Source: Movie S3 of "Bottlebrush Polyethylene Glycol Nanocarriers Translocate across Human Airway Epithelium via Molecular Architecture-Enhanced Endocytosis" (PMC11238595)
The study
The authors make a large, wormlike polymer, PEG-BB (a backbone densely grafted with short PEG chains), as a possible carrier for lung drugs. They test how it interacts with primary human bronchial epithelial cells grown at an air-liquid interface, where they form a layered epithelium with mucus, cilia and several cell types, and with mouse NIH-3T3 fibroblasts.

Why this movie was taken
It gives a side view through the full thickness of the epithelium after PEG-BB was added to the apical (air-facing) side; incubation was probably overnight. For such views, epithelium was scraped from its membrane, placed between coverslips and imaged by confocal microscopy with a 63x oil objective. Green is fluorescein attached to PEG-BB; grey appears to be transmitted light. Single panel. Scale bar 10 µm. The frame interval is not given, and it is not stated whether the 200 frames are a time series or focal steps.

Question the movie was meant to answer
Where is PEG-BB located within the epithelium, between its apical and basal sides?

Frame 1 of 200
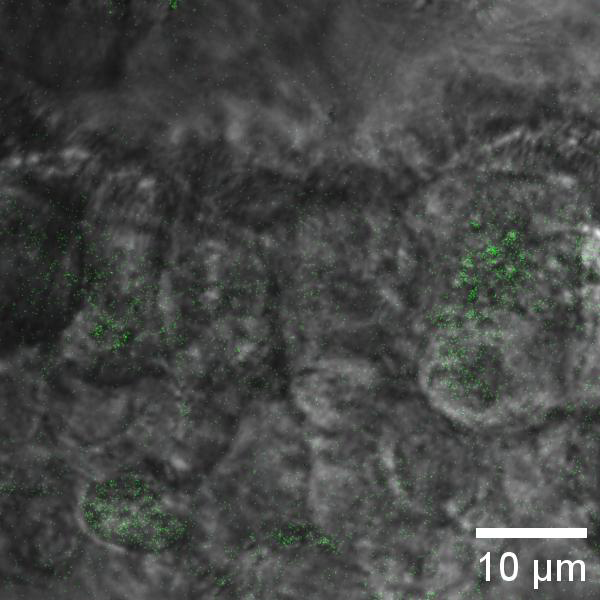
This is a human airway epithelium seen edge-on. In such cultures, ciliated and secretory cells face the air and basal progenitor cells sit on the membrane below. Mucus, beating cilia and tight junctions normally keep inhaled particles out, so a carrier added apically must pass the mucus and then either enter cells or slip between them. The experiment asks how deep fluorescein-labelled PEG-BB gets.

A fringe of fine, hair-like projections, most likely cilia, marks the apical border in the upper part of the view, and packed cells extend several layers beneath it. PEG-BB is already inside the tissue, with little left above the cilia. In the large rounded cell on the right it gathers in clustered puncta in the upper cytoplasm, probably endosomes or lysosomes, with weaker, more diffuse signal below. Deeper, toward the basal side, it fills an oval body about 9 µm long, which could be a small basal cell or a nucleus, and a flatter patch beside it. Many neighbours hold almost none, so loading is uneven from cell to cell. The cell borders are not outlined by signal, which gives no hint of a large pool between cells. The signal is faint, so some autofluorescence could contribute, and one frame cannot show the route taken.

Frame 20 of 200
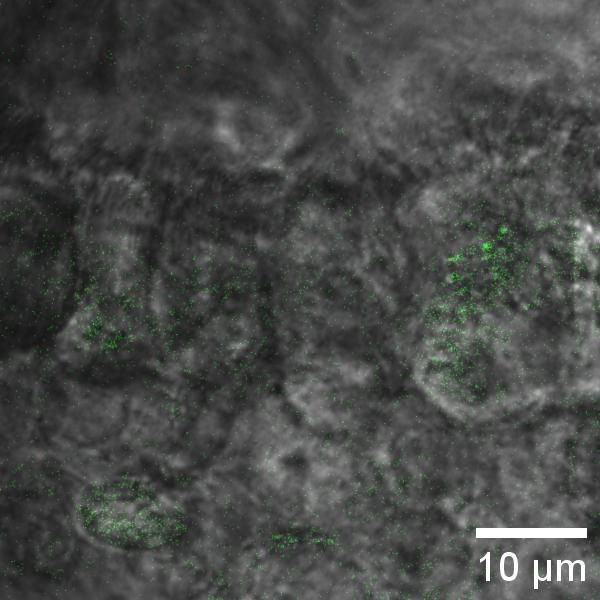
The epithelium is being rocked while its internal PEG-BB load stays essentially in place. The ciliary fringe changes texture from frame to frame, and the apical outline of the large cell on the right flattens and rises again, as if pushed by beating cilia. At frames 9–11 all layers, deep ones included, jump together by about 0.7 µm and swing back sideways, so the tissue is displaced as a whole, by ciliary force, fluid flow or the microscope. Such reversible motion fits a time series of living tissue better than a one-way focal sweep.

PEG-BB keeps the same distribution: puncta in the upper cytoplasm of the large cell, a weaker pool below, and signal in the deep oval body and its flat neighbour. The puncta flicker, but noise and the cell's jostling are enough to explain it. No signal is seen advancing from the apical to the basal side, so most uptake probably preceded the recording.

A granular, PEG-BB-speckled body comes into view above the cilia at frames 2, 7, 12–13 and 17 and is gone in between. This regular return, about every five frames, suggests one object swinging or being carried round, probably a shed cell or mucus clump moved by the cilia, rather than chance debris.

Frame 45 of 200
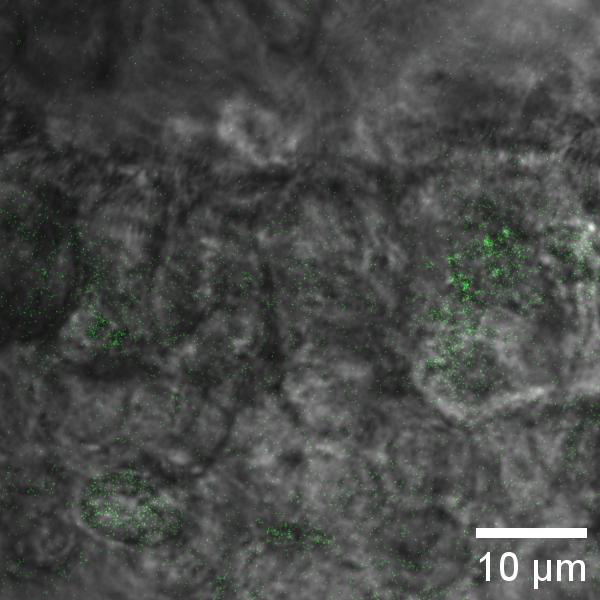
The epithelium keeps its PEG-BB stored in fixed places while the cilia go on moving above it. In the large cell, the brightest puncta hold the same arrangement throughout, to within a few tenths of a micrometre once the cell's own motion is allowed for. That favours real, long-lived compartments, probably endosomes or lysosomes, over noise or freely diffusing polymer. They make no directed run toward the basal side.

A second, smaller cluster also persists low in a cell on the left, beneath a striated, cilia-like tuft, and a single small spot persists in the middle layers below it, so the large cell is not the only one above the deep layer holding PEG-BB. The deep oval body and its flat neighbour shift slightly and stay labelled, with no sign of filling from above.

The ciliary fringe changes between fine stripes and blur, consistent with beating. Above it the speckled body keeps returning, at frames 22–23, 28, 33–34, 38 and 42–43, and when seen in two successive frames it has moved about 4–7 µm toward the same side. That fits an object carried round by ciliary flow; in human bronchial cultures, circularly aligned cilia drive rotating flows with radii from about 10 µm upward (PMC5799192). It is not seen entering a cell.

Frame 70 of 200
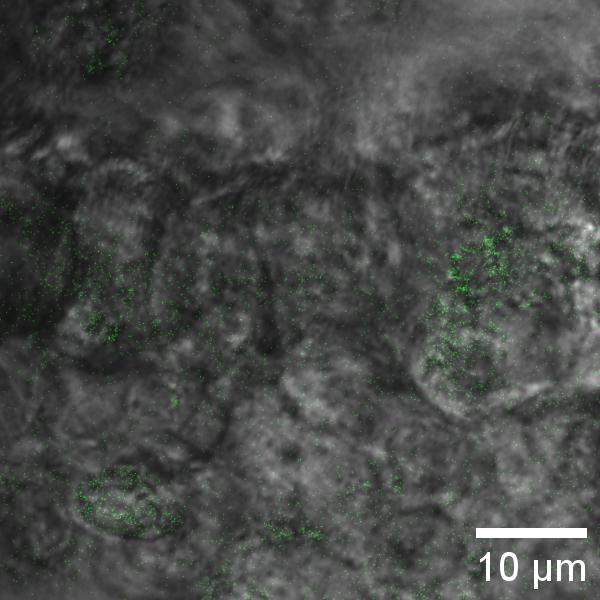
The epithelium still holds its PEG-BB in the same cells, and the large cell now shows more clearly how its load is arranged. The weaker signal low in this cell lies along its left side and partly over a rounded, darker region, which could be the nucleus. Beside it, a smooth zone about 7 µm across carries almost no signal and is at least as good a candidate. Either way the bright puncta would sit between nucleus and apical surface, where polarized epithelial cells often keep many endosomes and lysosomes. They keep their positions and do not move steadily downward.

The deep oval body and its flat neighbour stay labelled, and faint speckles recur in the deep layer between that patch and the large cell. They flicker singly, but their group keeps one place and a steady strength, so other deep cells probably hold a little PEG-BB too, without new arrival.

Cilia continue to change texture. Above them, the speckled body returns every three to five frames (47, 51, 55, 59, 62–63, 66, 70). It is rounded and granular, at least 13 µm across, and carries its PEG-BB in patches like the loaded cells below, so it is probably a shed cell or cell-laden mucus clump. It stays well clear of the cells.

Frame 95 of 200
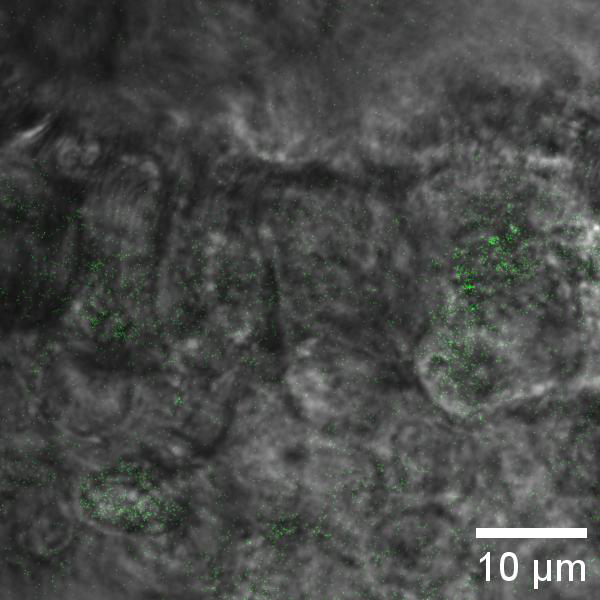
The large cell keeps its PEG-BB in the same compartments above the weaker pool. The two brightest puncta near the apical side and a compact spot on the cell's left flank all hold their places to within a few tenths of a micrometre, as expected of vesicles that are tethered or confined by crowded cytoplasm. Their brightness flickers from frame to frame, but averaged over several frames it stays much the same, so the left flank is not regrouping measurably. The pool does not grow, so there is no sign of net transfer toward the basal side.

The deep oval body, its flat neighbour and the smaller cluster on the left also remain labelled and in place.

Above the beating cilia, the speckled body goes on returning to much the same place, at frames 74, 78, 82–83, 87–88 and 92, each time for only one or two frames. From frame 82 to 83 it travels about 6–7 µm sideways and toward the cilia. Its rhythm, about 4.5 frames, is not shared by the PEG-BB signal in the cells, so this is the object's own motion rather than rocking of the whole field. It could be circling in ciliary flow or swinging on a mucus tether; one optical section cannot tell which.

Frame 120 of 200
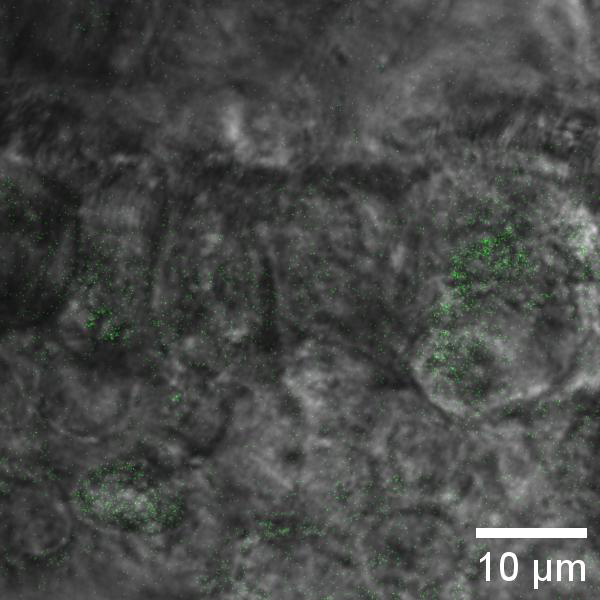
The large cell keeps its PEG-BB in the same cytoplasmic compartments. The cluster looks more even in the last frame, but the apical puncta and the compact spot on the left flank stay where they were, the latter at most slightly dimmer in the second half of the interval, so the vesicles are not spreading apart. The signal does not advance toward the basal side.

A smooth, rounded zone stands out beneath the granular, PEG-BB-rich cytoplasm and stays almost free of signal. It is a good candidate for the nucleus, with the lower pool lying beside it.

In the deep oval body, PEG-BB is stronger around the edge than in an off-centre spot about 3 µm across, which holds little more than half as much. That gap is smaller than a typical epithelial nucleus, so it could be a vacuole, a small nucleus cut near its edge, or a nucleolus if the whole body were a nucleus.

Cilia still shift between stripes and blur. A bright strand without PEG-BB, probably mucus, sweeps over the large cell around frames 107–112. Elsewhere above the cilia the PEG-BB-speckled body keeps its rhythm (96–97, 101, 105–106, 110, 114–115, 119), so labelled and unlabelled material are being moved side by side.

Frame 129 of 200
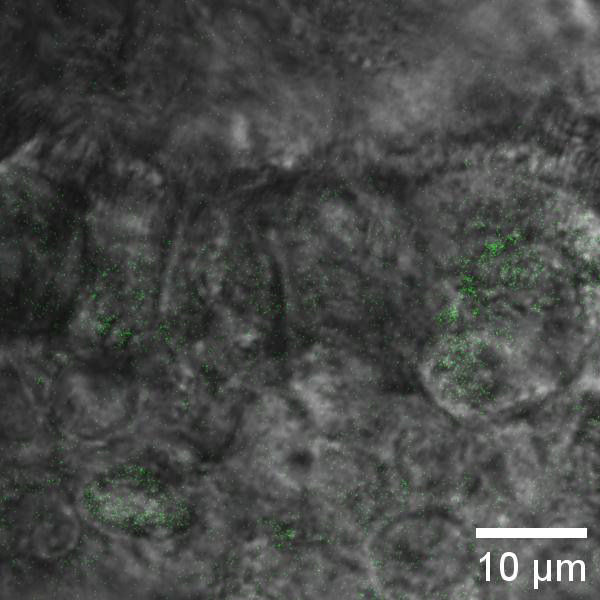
The large cell keeps its PEG-BB in separate compartments. The apical puncta and a chain of spots down the cell's left flank toward the lower pool stand out again after the even-looking frame 120, in the same positions as before it, so that brief evenness was noise or a slight focus change and not dispersal. The chain probably consists of endosomes or lysosomes in the cytoplasm beside the probable nucleus; its spots keep their order and do not run downward, so it shows an arrangement rather than basal transport.

The deep oval body shifts by about 0.7 µm together with the large cell and the other layers, most of it in one step between frames 123 and 124, and still shows PEG-BB around its rim, while a rounded cell or nucleus outlined nearby carries little.

A weakly labelled, sharply outlined body about 6 µm long passes above the cilia in frames 124 and 125 only, covering about 7 µm between the two frames. It differs from the larger speckled body, which is also present at frames 123–124 and 128. It is probably a shed cell or cell fragment carried by ciliary flow, and its passage just as the tissue jumps suggests, without proving, that both were moved by the same surge.

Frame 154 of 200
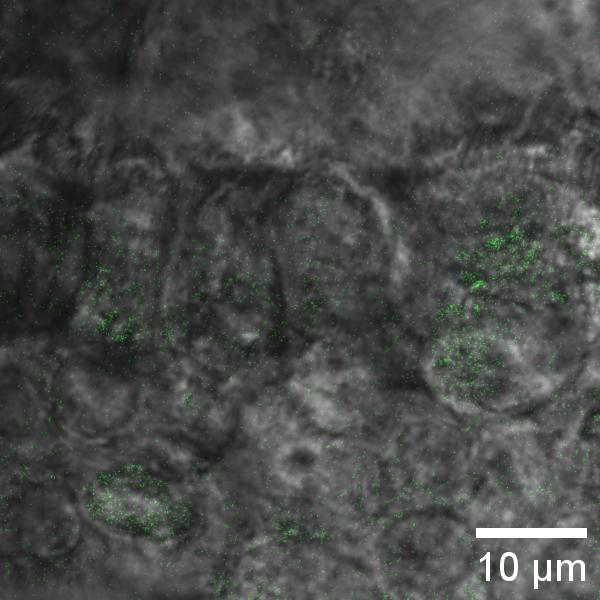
The large cell keeps its PEG-BB above and beside the probable nucleus, with still no net move toward the basal side. The apical puncta and the compact spot on the left flank persist in place throughout. The lower spots of the flank chain come and go between single frames, which noise explains, and show no lasting rearrangement.

Towards the end, a bright curved line outlines the apical shoulder of the rounded cell just left of the large one. A fainter arc lies on the same path at frames 151 and 153 before it sharpens at 154. It is therefore probably that cell's border tilting into focus as the dome moves, though a mucus strand lying over it is possible. It carries no clear PEG-BB, which gives no support for a pool between these cells, though weak signal could be missed.

The deep oval body and the smaller left cluster stay labelled. Above the beating cilia, the speckled body keeps returning every three to five frames (132–133, 136–137, 140–141, 144–145, 148–149, 152–153), now usually visible for two frames at a time and shifting the same way in each pair. It is still being carried round or swung by the flow, and does not enter a cell.

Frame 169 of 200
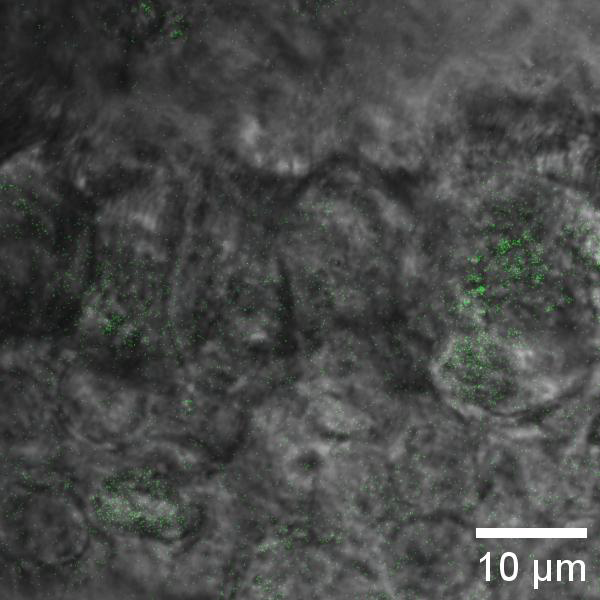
The large cell keeps its PEG-BB in place while the whole tissue is nudged sideways. Its spots, the lower pool, the smaller left cluster and the deep oval body all end about 0.6 µm over in the same direction, much of it in a single step between frames 163 and 164, so the puncta's displacement is tissue motion rather than vesicle transport. The compact left-flank spot and the more apical cluster remain recognisable throughout, consistent with confined endosomes or lysosomes. The lower pool stays inside the cell's rounded basal rim, with no signal seen crossing into the cells below.

The neighbouring cell's bright shoulder line dims by frame 155, but a fainter arc returns along the same path at frames 156, 158 and 166. This favours a border tilting through focus over a passing mucus strand. Its apical dome changes shape and ends more peaked, possibly pushed by ciliary motion.

The smaller left cluster keeps a steady signal apart from noise between single frames. Above the cilia, the speckled body returns at frames 156–157, 160–161, 165–166 and 169, with its PEG-BB in differently arranged clumps each time, as if it were tumbling. It stays well clear of the cells.

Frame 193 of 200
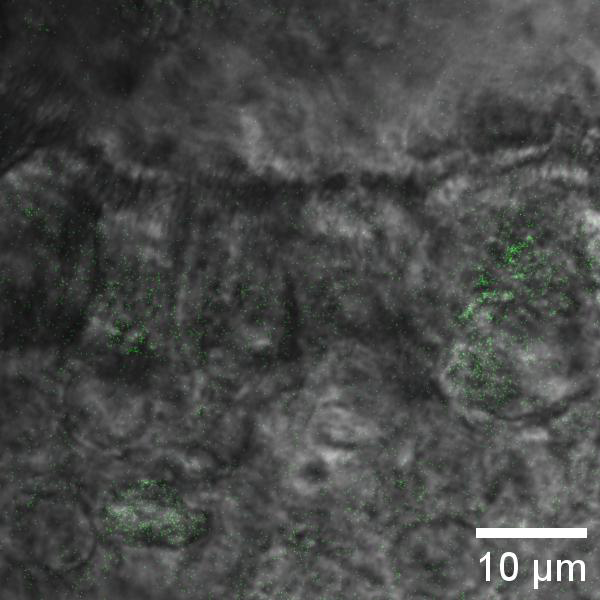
The epithelium keeps its PEG-BB inside the same cells while its apical surface is repeatedly deformed. The dome of the cell left of the large one flattens, peaks and flattens again several times, so the peaked shape at frame 169 was one phase of a reversible motion, possibly driven by ciliary beating. Over the large cell, the cilia change from oblique stripes to a flatter band above a row of short striations, perhaps shafts swept over near their bases.

The large cell's apical-side cluster persists, but its left flank changes: the compact spot there weakens by about a quarter while a short line of puncta about 2 µm lower, just above the pool, brightens. This could be vesicles rearranging locally. A bright structure comes into focus in the same place, so tilt could also do it. The pool itself does not gain signal.

The deep oval body moves about 1 µm, partly sideways and partly toward the basal side, with its load intact. The large cell and the left cells move the same way but less, so the tissue as a whole is drifting and stretching slightly.

The smaller left cluster keeps its signal. Above the cilia, the speckled body still returns about every five frames (174–175, 179–180, 183–184, 188–189), without entering a cell.

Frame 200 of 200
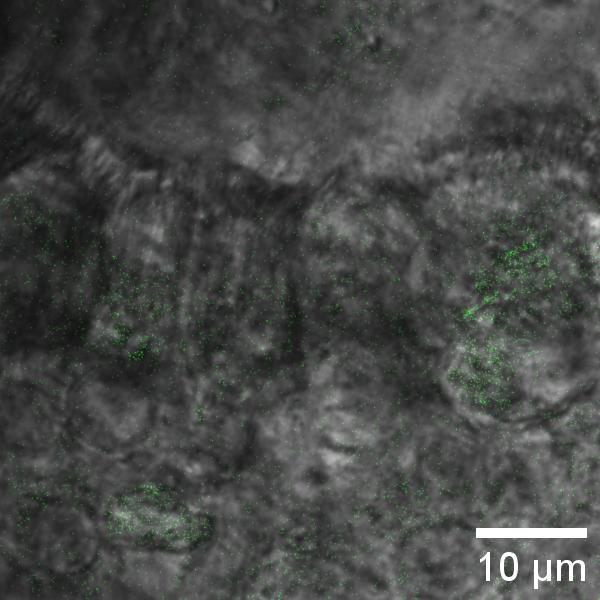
The epithelium ends the recording with its PEG-BB still held inside cells, both in the upper layers and deep toward the basal side, and with no visible transfer between them. In the large cell, the line of puncta on the left flank persists, probably as confined endosomes or lysosomes. The apical cluster looks looser at the end, but it loosened and tightened within these few frames, so this is not dispersal. The lower pool and deep oval body are still labelled. The flat patch beside the oval body is now faint, the end of a gradual fading rather than a sudden loss.

The cilia still appear to beat: the left tuft stands in sharp stripes near frame 197 and then leans over, while the neighbouring dome rises and flattens again. The speckled body passes above them once more at frames 194 and 198–199, and other faintly labelled material follows, without entering cells.

The movie therefore shows where PEG-BB resides, not how it got there. Deep cells may have received it through the layers before recording, but scraping could also have exposed them to polymer directly.

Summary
An airway epithelium shields deeper cells with mucus, beating cilia and tight junctions. This epithelium already holds PEG-BB inside some cells at frame 1 and keeps that distribution to frame 200. In the large upper cell, the main puncta stay within a few tenths of a micrometre of their places in the cell, probably as confined endosomes or lysosomes, above a weaker pool beside the probable nucleus. Only its left flank changes: from about frame 165 a lower line of puncta brightens as the spot above it weakens, which could be vesicle movement or tilt. A smaller cluster on the left, a spot in the middle layers and a deep oval body stay labelled. Most compartments fade by about 15–25%, the flat patch near the oval body by about half, and the lower pool not at all; bleaching and focus drift could both contribute. From frame 120 to 200, all layers shift together, about 2 µm sideways and 1–1.6 µm basally. Cilia keep changing texture, consistent with beating too fast for these frames to follow, and the neighbouring dome rises and flattens. Above them a rounded, PEG-BB-speckled body at least 13 µm across returns about every 4.5 frames throughout, probably a shed cell or mucus clump moved by ciliary flow. It is not seen entering a cell.

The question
PEG-BB lies at several depths of the epithelium, mainly in patches that appear to be inside cells. It is in the upper cytoplasm and lower pool of the large cell, in a middle-layer spot and in the deep oval body; frames 1, 70, 120, 169 and 200 all show this. Other upper cells carry a weak haze, while most middle-layer cells hold almost none. Cell borders are not brighter than cell interiors. The movie answers the question partly. It shows deep signal clearly, but the supporting membrane, a cell-border marker, a nuclear marker and an unlabelled control are not shown. No signal is seen crossing between layers. Within the large cell the signal's average depth shifts basally by only about 0.4 µm, which fading and tilt could explain. The route is unknown, and scraping may have exposed deep cells directly.

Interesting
1. Neighbouring cells hold very different amounts of PEG-BB. I am fairly sure of the unevenness within this plane, but not of its cause. Uptake could depend on cell type, or on damage from scraping. Test with ciliated, secretory and basal markers plus a viability dye, in intact cultures imaged in three dimensions.

2. The large cell has distinct puncta above but a diffuse pool below, and the oval body is brighter at its rim than in a gap about 3 µm across. The pool could be many small vesicles, polymer released into the cytoplasm, or autofluorescence; the gap could be a vacuole or part of a nucleus. Confidence is low. Test with nuclear, endosome and lysosome markers, a galectin reporter of vesicle damage, and unlabelled controls.

3. The labelled body above the cilia returns rhythmically. I am sure of the recurrence, with intervals of three to six frames, but not of whether it circles, tumbles or swings on a tether, and faster motion could be undersampled. In human bronchial cultures, circularly aligned cilia drive rotating flows with radii from about 10 µm upward (PMC5799192). Test with faster imaging, tracer beads and a dynein inhibitor, which would also show whether cilia deform the neighbouring dome.

